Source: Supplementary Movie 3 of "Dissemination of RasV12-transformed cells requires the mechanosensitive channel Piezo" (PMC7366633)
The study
The authors switch on the oncogenic Ras form RasV12 in intestinal stem cells and enteroblasts of the adult fly midgut, using the temperature-controlled driver esg-ts (esg-GAL4, tub-GAL80ts, UAS-GFP), and examine how these cells behave in the intact tissue.

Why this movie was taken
It is the ex vivo recording of a RasV12 posterior midgut after 2 days of induction at 29 °C; other movies show the driver alone and an activated Raf. The gut was dissected from an adult female and held in culture medium, anchored at both ends. Green is GFP, marking the cells in which the driver is active; nothing else is labelled. Single panel, confocal z-projection of a 25 µm stack. The printed clock (h:min:s) runs from about 0:09 to 4:00. Scale bar 0 to 250 µm. The grey arrow marked "Posterior" gives the gut's orientation; white arrowheads were added by the authors.

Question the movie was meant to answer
What do the GFP-marked RasV12 cells, and the space around the gut, look like over about 4 h, and does anything change?

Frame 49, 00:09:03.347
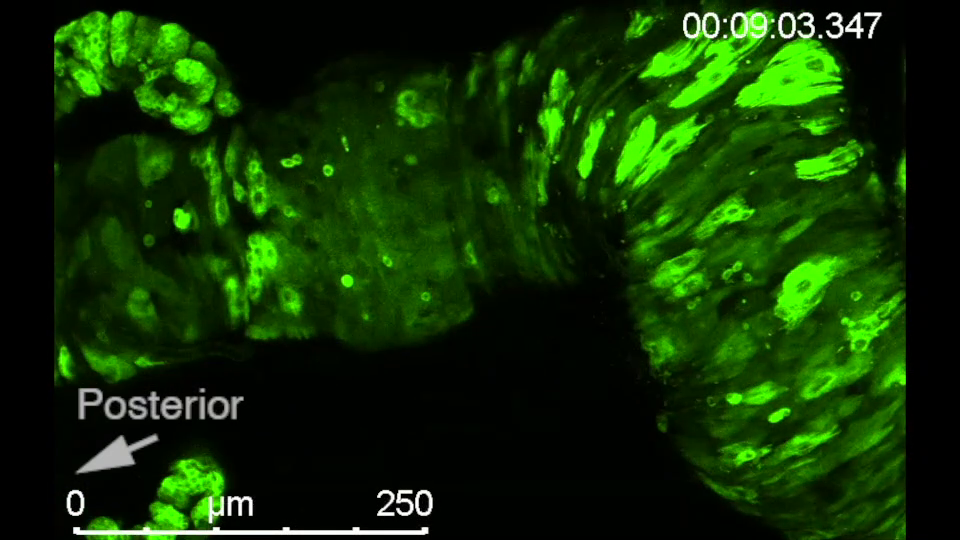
The adult fly midgut is a tube of absorptive enterocytes and hormone-secreting enteroendocrine cells, resting on a basement membrane and wrapped in visceral muscle. Basal intestinal stem cells normally renew it, dividing and producing enteroblasts that mostly grow into polyploid enterocytes. EGFR/Ras/MAPK signalling promotes that division and growth. Here esg-ts has held Ras on in stem cells and enteroblasts for two days, and the question is whether these cells stay in the epithelium, and which way they go if they leave.

The GFP-marked population is already abnormal and varied. A few cells are small and round, about 10 µm, as expected for progenitors, but many others, especially around the bend, are tens of micrometres long, with large GFP-poor nuclei. These are probably enteroblasts driven into growth toward an enterocyte-like state, with GFP still present. Some larger patches hold two nuclei, so they are clusters or adjoining cells. Their long axes run around the gut's circumference, perhaps shaped by folds and circular muscle. Dim, unmarked-looking epithelium lies between them.

The coiled tubes beside the gut are probably Malpighian tubules. The space outside the gut is otherwise nearly empty, with at most a tiny body at its edge, so there is no clear sign of cell escape yet.

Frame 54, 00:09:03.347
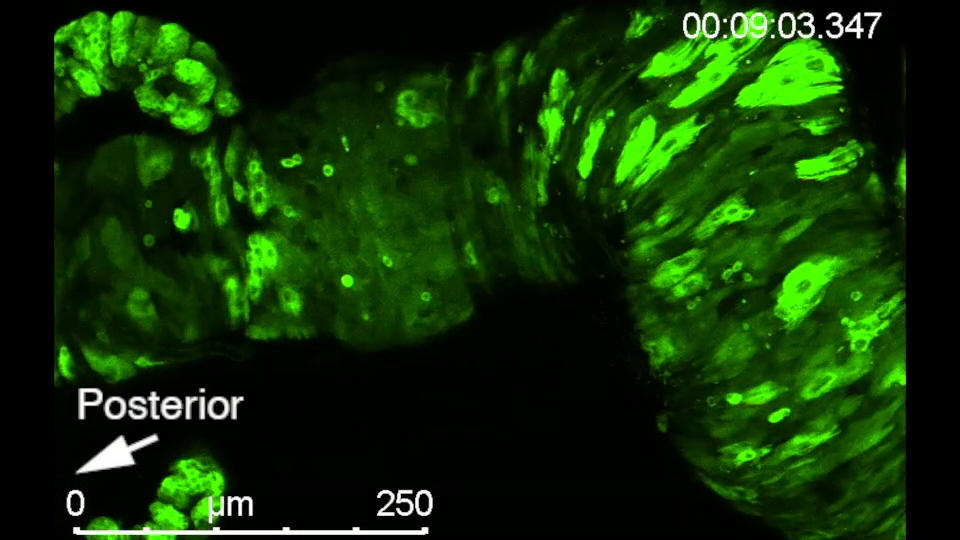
No biological time passes here: the printed clock stays at 00:09:03.347 and every GFP-marked cell, large or small, is identical in outline and brightness, because the movie is holding one recorded image while the orientation label brightens. The stillness therefore says nothing about whether the RasV12 cells are quiescent, firmly attached or about to move.

The held image does serve as the baseline. The marked cells still lie within the gut wall, and the space in the concave side of the bend holds no clear GFP-positive cells. If cells leave basally, they would have to get through the basement membrane and visceral muscle and should then appear in that space. Cells lost apically would enter the lumen instead, where this surface-weighted 25 µm projection might miss them.

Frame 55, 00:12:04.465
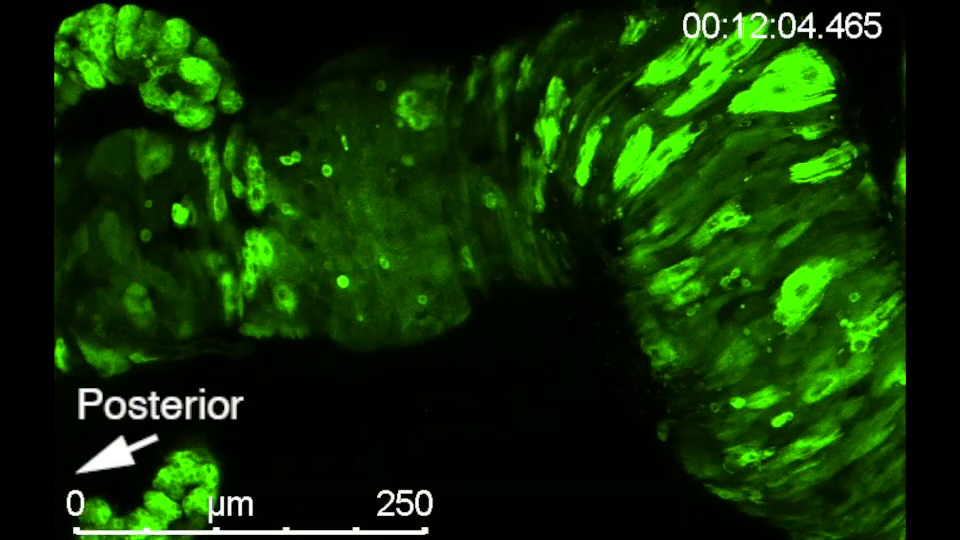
The gut wall flexes over these three minutes, carrying its RasV12 cells along. Large marked cells on the outer side of the bend shift 5 to 8 µm toward the posterior limb and the concavity, while cells farther down the anterior limb, and most of those in the posterior limb, move only about 1 to 4 µm, in differing directions. Neighbours move together, keeping their spacing, outlines and nuclei, so this is tissue movement and not migration. Visceral muscle, which often stays active in explanted guts, is the probable driver, though settling of the anchored gut could do the same. The nearby tubules also shift.

The large cells' edges are split into fine parallel strips along the circumference, probably where their basal surfaces press against circular muscle fibres. This supports the earlier idea that muscle helps shape them.

No marked cell clearly rounds up, divides or leaves. The space inside the bend remains free of GFP-positive cells, and the tiny body at the gut's edge remains there.

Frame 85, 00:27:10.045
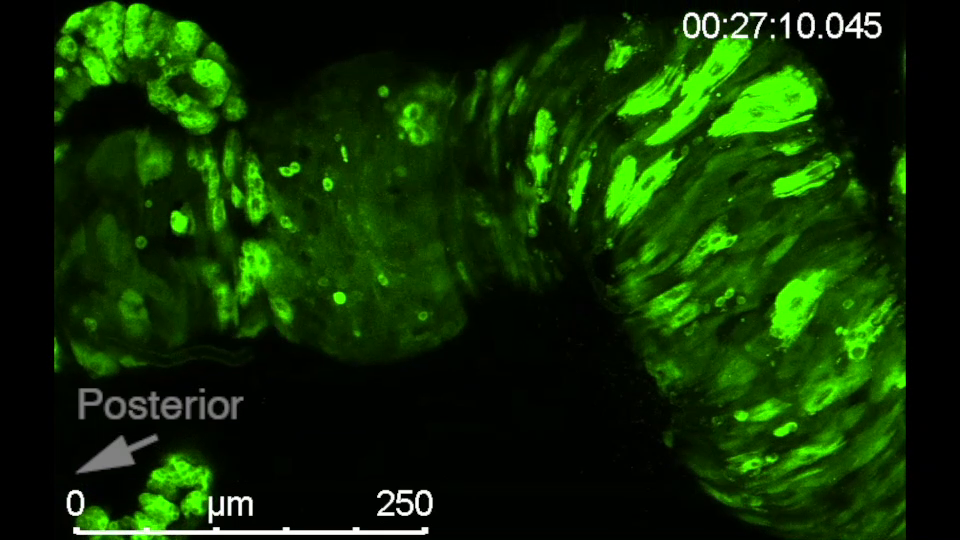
One RasV12 cell now starts to change shape on its own while the bend keeps deforming. The slender cell near the inner curve shortens from about 43 to 37 µm, its bright area falls by roughly a quarter, and by 24 to 27 min small rounded bumps break the smooth outline of its lower flank, nearest the concavity. Large neighbours keep smooth flanks through the same tissue movement, so this is probably contraction with the first membrane blebs, though folding of the wall could contribute to the shortening. Small round bodies at its other end stand out more as it shortens, and are not evidence of division.

The largest marked cells on the outer curve move a little over 20 µm toward the inside of the bend, while those farther down the anterior limb move only about 10 µm. The wall is therefore being compressed or rotated rather than simply carried along. The drift is shared by marked and dim epithelium, which suggests slow visceral muscle tension or relaxation of the anchored explant, not cell crawling. Edges of several large cells split into clearer strips, as expected if they fold against the muscle.

No GFP-positive cell clearly leaves the wall; the tiny edge body stays put.

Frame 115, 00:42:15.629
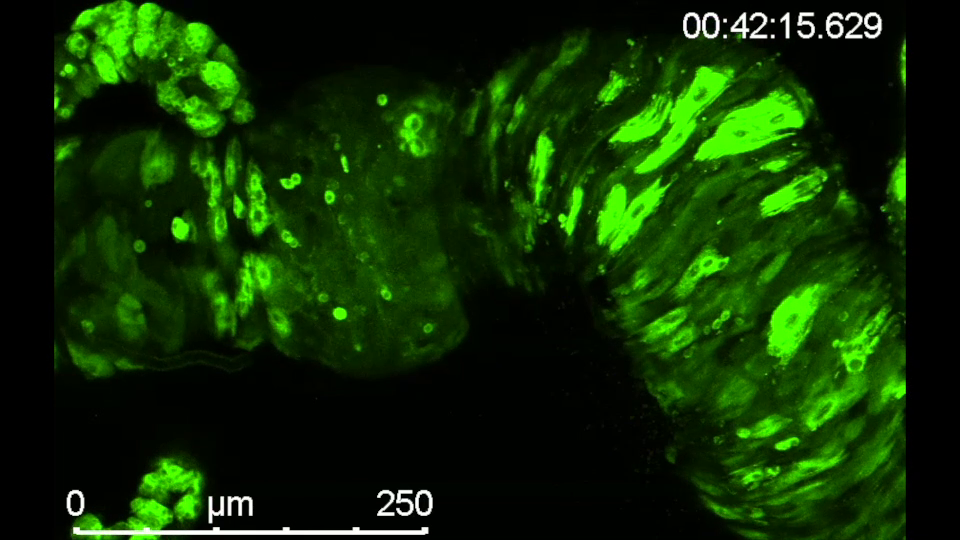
The slender RasV12 cell at the inner curve is now blebbing. The small bumps on its lower flank have grown, in successive images, into a bright rounded lobe about 5 µm across, still continuous with the cell and pointing away from its long axis toward the concavity. Growth from the cell's own surface argues against a separate progenitor tilting into view. A bleb forms where cytoplasmic pressure pushes the membrane off a weakened actin cortex; GFP filling the lobe as brightly as the cell body fits that, although no membrane or cortex marker is present. Stress in the explant could also provoke it.

The gut meanwhile buckles further into its bend. Large marked cells on the outer curve move about another 20 µm toward the concave side, with a slower phase around 33 to 36 min. Those on the anterior limb and the small cells of the posterior limb move roughly 10 µm the same way. Because these cells keep their neighbours, nuclei and striped edges, sustained muscle tone or explant settling explains this better than migration.

The tiny edge body moves with the wall, so it is probably attached. Fine faint specks lie outside the anterior limb, but no whole marked cell is clearly free.

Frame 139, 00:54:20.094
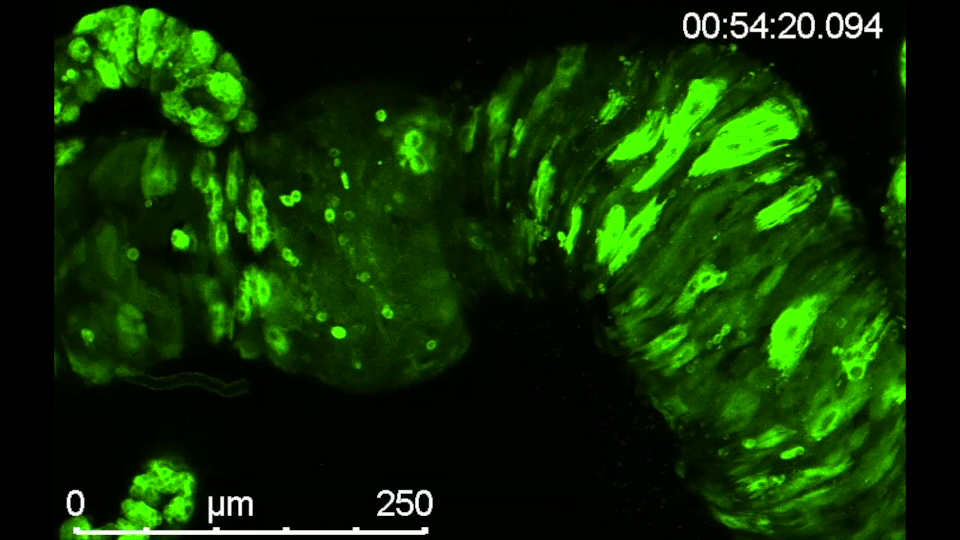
The slender RasV12 cell keeps its bleb. The bright lobe on its flank stays continuous with the cell, reaching about 13 µm from the cell's axis, while the bright area of cell plus bleb hardly changes, so nothing large has been lost. In cultured cells a bleb is usually retracted within 1 to 2 min as a new cortex contracts inside it (PMC4632591). This lobe is seen at every three-minute sample, so it is either unusually stable or renewed at the same site; the sampling cannot tell these apart.

The gut keeps sagging into its bend in bursts: marked cells barely move until about 48 min, then speed up to 5 to 6 µm per three minutes. By 54 min most outer-curve cells and the small round cells of the posterior limb have drifted about 10 to 14 µm toward the concave side, and the large anterior-limb cell about 8 µm. Intermittent visceral muscle tone, or slipping of the explant, would produce this shared displacement; crawling cells would lose their neighbours, which these do not.

Tiny dim bodies at the foot of the next elongated cell, present since the start, and fine dots along the outer margin could be pieces shed by RasV12 cells, or structures exposed by tilting. No whole marked cell has detached.

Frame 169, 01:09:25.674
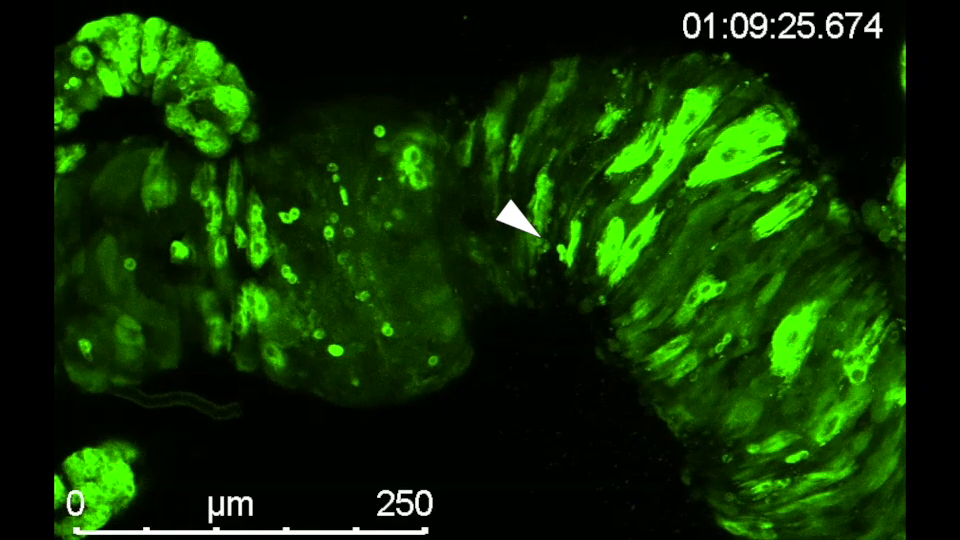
Blebbing at the inner curve continues without release. The authors now flag this site: between the arrow and the slender cell lies a group of two or three dim GFP-positive bodies, a few micrometres across, at the foot of the neighbouring elongated cell and 10 to 20 µm from the slender cell. Bodies have been there since the first images, so the label does not mark a sudden event; they could be blebs of that neighbour, older fragments or the tip of a buried cell. The slender cell's own bright bleb remains attached, and its bright area is steady.

The gut wall sinks further. RasV12 cells of the outer curve move about 7 to 9 µm toward the concave side, the small posterior-limb cells about 12 µm, and those farther down the anterior limb only about 4 µm. Neighbours still travel together, so the wall is bending or settling and cells are not crawling. Separately, the tubule below the posterior limb swings roughly 30 µm sideways, nearly all in the last three minutes. That faster, local movement is probably Malpighian tubule writhing or release of a snag.

No marked cell leaves the wall.

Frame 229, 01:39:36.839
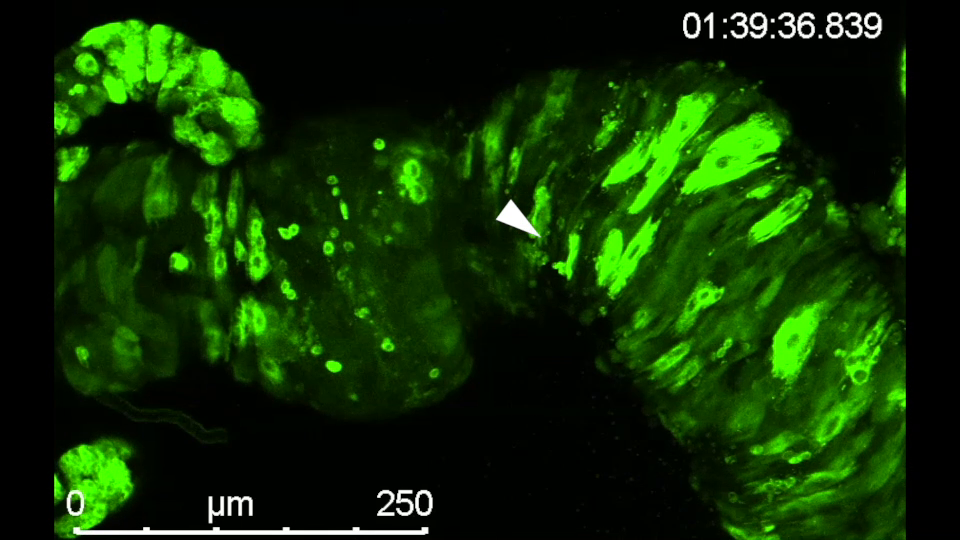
The RasV12 slender cell at the inner curve keeps remodelling its bleb. The lobe changes outline from one three-minute image to the next and by 1:39 throws out a short sideways arm, reaching about 14 µm from the cell's axis, while the cell body stays put. Repeated reshaping of an attached lobe is what active blebbing would look like, and the tissue around it is nearly still, so tilting explains it poorly. The dim group of bodies beside it keeps about the same extent, and nothing is clearly free outside the gut.

The wall keeps settling in steps. Small posterior-limb cells move about 11 µm together, with near-pauses at about 75 to 81 and 90 to 93 min, while cells far down the anterior limb hardly move. Their pairs and chains stay intact, so the explant, and not the cells, is moving, through intermittent muscle tone or slippage.

One small round cell far down the posterior limb, bright at 1:15, is a dim ring at 1:18 and gone by 1:21, while its neighbours stay sharp and in place. Slipping out of the imaged depth, loss into the lumen or rupture with loss of GFP could each do this; the still neighbours argue against general tilting.

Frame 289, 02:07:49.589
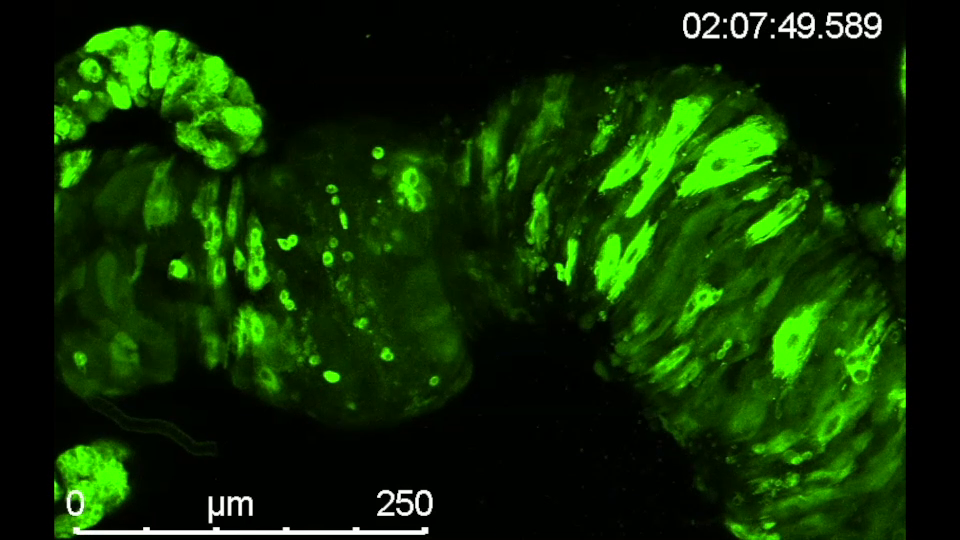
The slender RasV12 cell extends and withdraws protrusions while the rest of the epithelium is almost still. At 1:48 a thin process with a knob at its tip rises from the bleb alongside the cell; it is shorter and thicker at 1:51 and gone by 1:55, and another arm reaches sideways at 2:04 and has withdrawn by 2:08. Such cycles over three to six minutes fit blebs that inflate and are pulled back by contraction of a re-formed cortex, probably actomyosin, though no marker reports it. The cell's bright area stays about the same, so nothing large has been shed. The dim group of bodies beside it keeps its brightness and place.

The wall settles more slowly. Small posterior-limb cells shift about 6 to 7 µm together toward the concave side, whereas large marked cells of the outer curve move at most about 3 µm and those of the anterior limb hardly at all. The pairs and chains in the posterior limb keep their outlines, nuclei and spacing, so these cells show no clear division or crawling.

Dim rounded bodies line the concave margin, still apparently attached; no whole cell has escaped.

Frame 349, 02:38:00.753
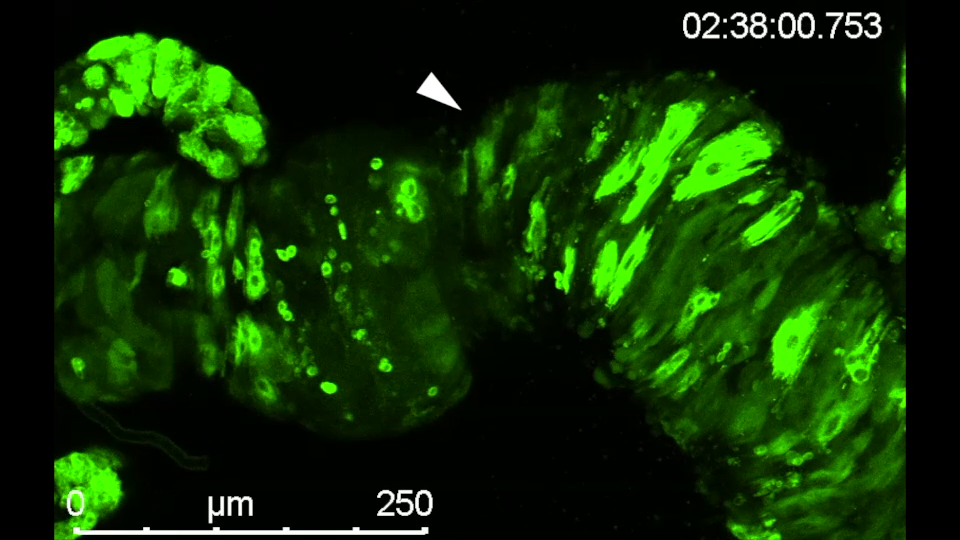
The slender RasV12 cell at the inner curve probably sheds a small piece. From about 2:16 a bead roughly 3 to 4 µm across rises from the top of its bleb; by 2:22 to 2:26 a gap, bridged if at all by a thin strand, separates the bead from the lobe, and at 2:29 the bead is gone while the bleb and cell are still there. Pinching off and drifting out of the imaged depth is the likeliest reading; retraction, or bursting of the bead, cannot be excluded. The cell body scarcely moves during this, so tilting is unlikely.

The wall sinks again, gradually: small posterior-limb cells shift about 8 µm toward the concave side, the slender cell about 5 µm, large outer-curve cells only 2 to 3 µm and the large anterior-limb cell not at all. Pairs and chains keep their nuclei and spacing, so settling or slow muscle tone still explains the drift.

From about 2 h 32 min the authors flag a second site, on the outer margin at the narrow junction between the two limbs. Only dim GFP-positive specks, a few micrometres or less, lie there, too small for an intact cell. No whole marked cell is free in the concavity.

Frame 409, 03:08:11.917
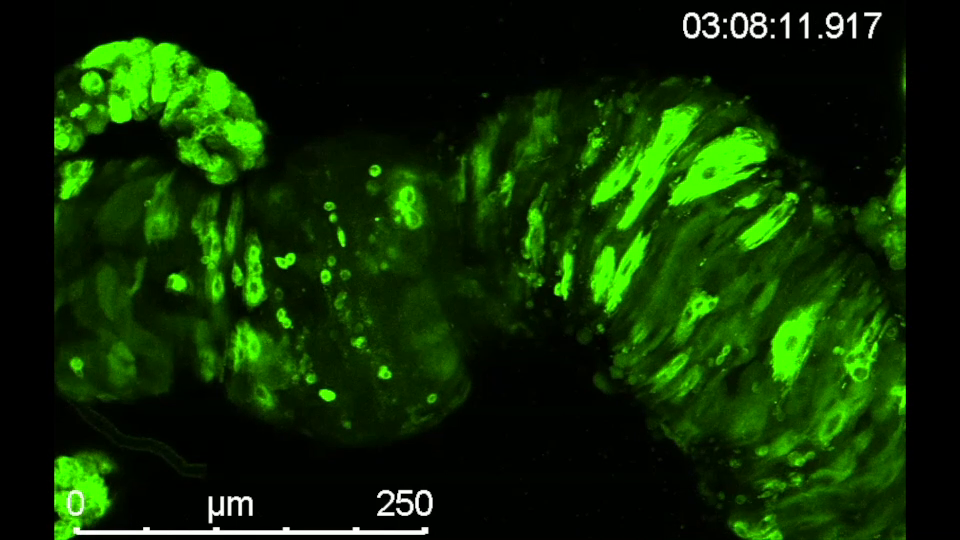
The RasV12 gut releases a small GFP-positive body at the outer margin flagged near the junction of the two limbs. At 2:47 it sits, dim, at the edge of the wall; by 2:50 it is brighter, about 4 µm across and roughly 10 µm outside, and through 3:08 it stays some 7 to 14 µm away, shifting a few micrometres between images while the wall beneath barely moves. Persistence for some 20 minutes argues against noise, and its independent jitter suggests it is free or on a slack tether. Its size fits a shed bleb or fragment better than a progenitor. Its parent cell is not identified, and a particle drifting in from outside cannot be excluded.

The wall sinks only about 5 to 6 µm among the small posterior-limb cells and hardly at all in the anterior limb, so settling is slowing. Pairs, chains and nuclei in the posterior limb keep their arrangement, with no clear division or migration.

The slender cell at the inner curve keeps its bleb and puts out brief small protrusions. At the concave margin far down the anterior limb, round bodies 4 to 7 µm across come into view from about 2:59 and change position between images, so they too are probably loosely held.

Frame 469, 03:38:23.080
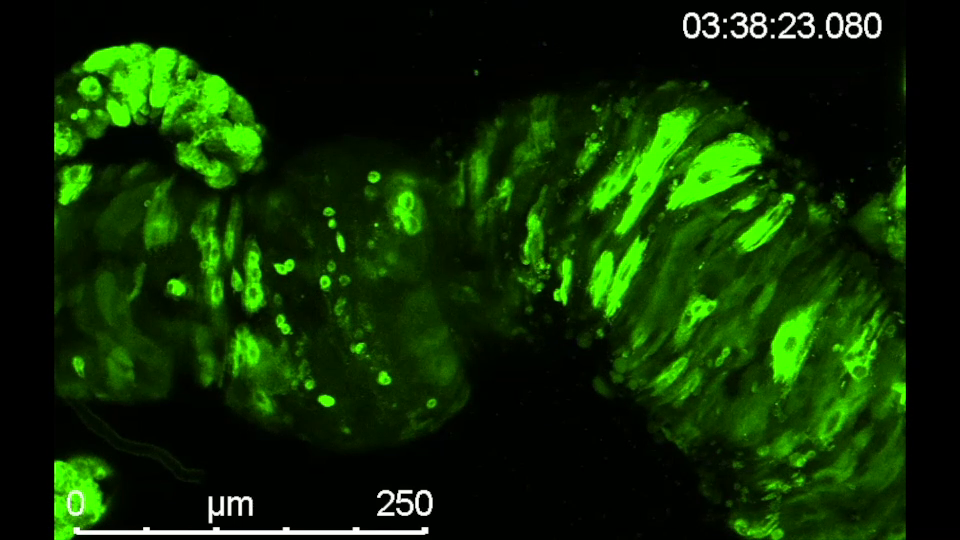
The slender RasV12 cell at the inner curve now casts off a large piece of itself. From 3:14 its bleb swells and lengthens into a string of lobes, reaching about 16 µm from the cell's axis at 3:20; by 3:23 the end of the string has separated as a bright body about 5 to 6 µm across with smaller beads beside it. At that step the cell's own bright area falls by about 28 µm², close to the 24 µm² of the freed body, so the material came from this cell. The body then shifts and changes outline over 3:26 to 3:38, coming to lie beside the neighbouring elongated cell. Neither parent nor neighbour moves, so tilting cannot explain it. Release of a bleb as a very large vesicle is the likeliest process; the cell survives it in place and keeps a bleb. Whether the body lies basal to the wall cannot be told from a projection.

The third flagged site, far down the concave margin of the anterior limb, holds round bodies about 4 to 7 µm across that shift relative to each other, while a larger ring-shaped one breaks up after 3:08. On the outer margin of the anterior limb a round body 6 to 7 µm across brightens by 3:32, with small beads around it.

The body freed near the limb junction has drifted about 30 µm from the wall, so it is detached. Most marked cells remain in the epithelium, and the posterior limb sinks only about 3 to 5 µm.

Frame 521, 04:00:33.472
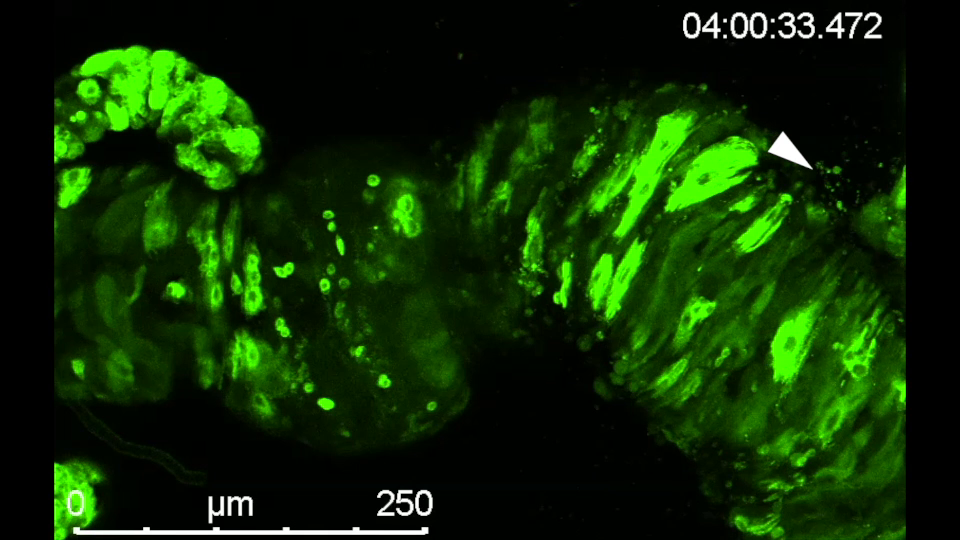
Release of GFP-positive material from the RasV12 gut becomes most conspicuous on the outer margin of the anterior limb, facing the adjacent tissue, the site the authors flag. The round body there, about 5 to 7 µm across and already carrying a few beads at 3:38, buds further until 3:45; from 3:48 small bodies multiply around it, and by 3:54 to 4:00 some fifteen to twenty, mostly 2 to 5 µm, form a loose group reaching 25 to 30 µm into the outside space. The nearby large cells and the granular patch at the margin stay still, so tilting explains this poorly.

Blebs or a shed fragment breaking into smaller vesicles would give this sequence, as would apoptotic fragmentation or explant damage. The granular patch is a plausible source, but no parent cell can be traced, and the bodies are smaller than intact progenitors.

At the inner curve the material cast off earlier stays beside the neighbouring elongated cell as a ragged cluster, while the slender cell that released it keeps its place and an attached bleb. The body freed at the limb junction drifts on, to nearly 50 µm from the wall. Most marked cells remain in the epithelium, so over 4 h this gut loses pieces of cells locally, with no traceable exit of a whole cell.

